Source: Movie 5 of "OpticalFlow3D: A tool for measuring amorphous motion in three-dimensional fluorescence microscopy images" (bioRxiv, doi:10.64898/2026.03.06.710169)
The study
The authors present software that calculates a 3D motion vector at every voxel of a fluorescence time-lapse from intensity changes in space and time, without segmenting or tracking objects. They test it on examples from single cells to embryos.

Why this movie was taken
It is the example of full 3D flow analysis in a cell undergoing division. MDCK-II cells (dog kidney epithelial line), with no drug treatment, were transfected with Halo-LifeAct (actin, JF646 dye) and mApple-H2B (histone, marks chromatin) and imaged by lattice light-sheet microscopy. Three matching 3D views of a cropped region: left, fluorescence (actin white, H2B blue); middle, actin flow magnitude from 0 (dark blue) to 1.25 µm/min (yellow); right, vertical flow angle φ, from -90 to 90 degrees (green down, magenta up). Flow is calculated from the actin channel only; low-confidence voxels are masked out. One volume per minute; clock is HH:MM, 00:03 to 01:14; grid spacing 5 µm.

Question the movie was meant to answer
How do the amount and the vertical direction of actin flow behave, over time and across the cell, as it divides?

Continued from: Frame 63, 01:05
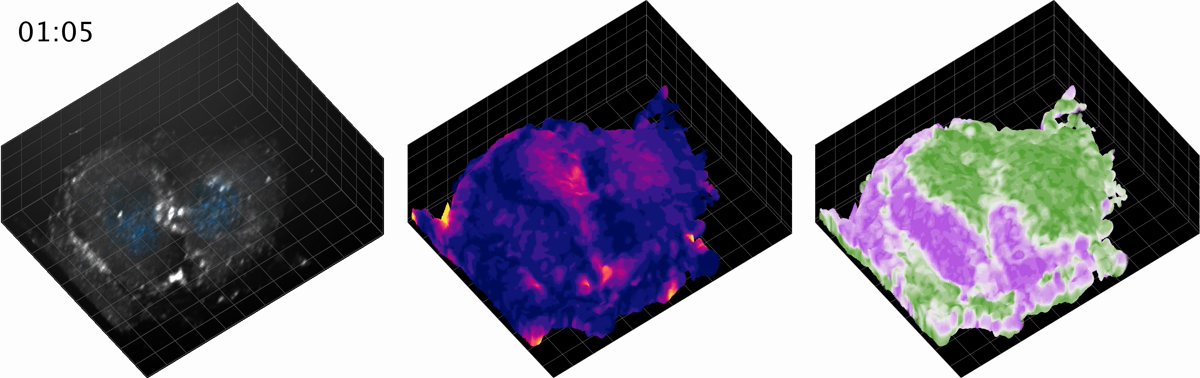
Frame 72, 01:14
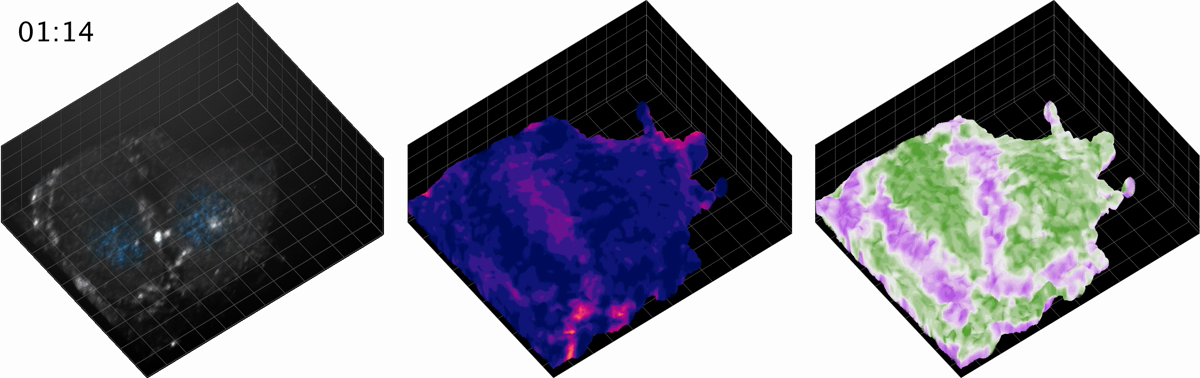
The daughters now flatten as two separate cells, each sinking over its own dome while the boundary between them rises. A short strip of upward actin flow appears high in the cleft at 01:07, joins the rising near flank by 01:09, and forms a continuous line between the two sinking domes by 01:11 that lasts to 01:14. This probably marks the cleft filling in as the spreading daughters press together and their junction gains height. Since upward flow now lines both the cleft and the near rims, outward redistribution within each daughter explains the pattern better than the near-side shift or roll considered at 01:05.

Most of the cortex is slow, and the one moderate patch on a dome beside the cleft fades by 01:14. LifeAct puncta between the H2B masses condense to one or two bright spots, with a dotted line along the interface, consistent with a maturing junction plus a possible bridge remnant; abscission remains unresolved. Fast flow persists mainly at the basal margin, saturating around 01:07–01:08 near a LifeAct clump that then dims, probably local protrusion or contact with the neighbour.

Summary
Mitotic shape change depends on cortical actomyosin tension, internal pressure and adhesion. This MDCK-II cell was spread at 00:03, with clumped H2B chromatin. Its ends withdrew in turn, one rising as the other sank, and by 00:18 it was compact, with a slow, LifeAct-rich cortex and H2B in a bar, probably a metaphase plate seen obliquely. It probably rotated slightly around 00:21, and its dome began sinking from about 00:31. Chromatin split at right angles to the bar at 00:35–00:36, and fast equatorial flow developed by 00:38. The furrow cut in from the near basal flank by 00:40 and from the opposite side by 00:42, while LifeAct brightened between the chromatin masses. In other cells, RhoA-activated myosin drives this constriction.

From 00:46 the daughters sank and respread unevenly, as mitotic tension probably relaxed. Their H2B masses drew closer by about a quarter in this view between 00:45 and 00:53, then parted again as the daughters flattened and slowed through 01:14, with LifeAct along their shared boundary. The movie does not measure tension or adhesion, or show whether abscission occurred.

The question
The movie answers this clearly for the pattern, but only partly for amount. Actin flow comes in bursts around a quiet metaphase. Average speed over the visible surface, read roughly from the map, peaks near half the scale at 00:07, stays near a sixth from 00:17 to 00:33, and rises to about a third in early cytokinesis (00:39). It dips at 00:45, rises again with respreading (00:51), and ends near a tenth (01:14). Direction varies by region: during rounding one end rises as the other sinks; at 00:38 the equator sinks between rising polar flanks; at 00:54 upper domes sink while near flanks rise; at 01:14 the boundary between the sinking domes rises. Peaks above 1.25 µm/min are clipped, this is one cell seen from one side, and actin assembly or loss can register as flow.

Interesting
1. The furrow starts one-sided, at the near basal flank (00:38–00:42). Adhesion could bias it: MDCK furrows ingress from the bottom on weakly adhesive substrates but more from the top on strongly adhesive ones, and cell contacts also matter [PMC4949487]. Confidence is moderate, because the far side is partly hidden and this view mixes near with basal. Test: image myosin II and a RhoA sensor in end-on sections on low and high fibronectin.

2. The daughters respread unevenly: both sink at 00:46–00:47, but the neighbour-side one reverses by 00:49 and sinks again by 00:52, while the other keeps sinking. Contact with the neighbour, a roll of the pair or unequal adhesions could explain this. The interruption is clear, but its cause is a guess. Test: compare isolated and neighbour-contacting divisions, imaging paxillin.

3. The dome turns downward from about 00:31, some four minutes before chromatin visibly separates. Cortical relaxation or elongation might begin slightly before anaphase onset. Confidence is low, since rolling could mimic it and an unfavourable view of the plate could hide early separation. Test: measure cell height against a cyclin B degradation reporter in many cells.

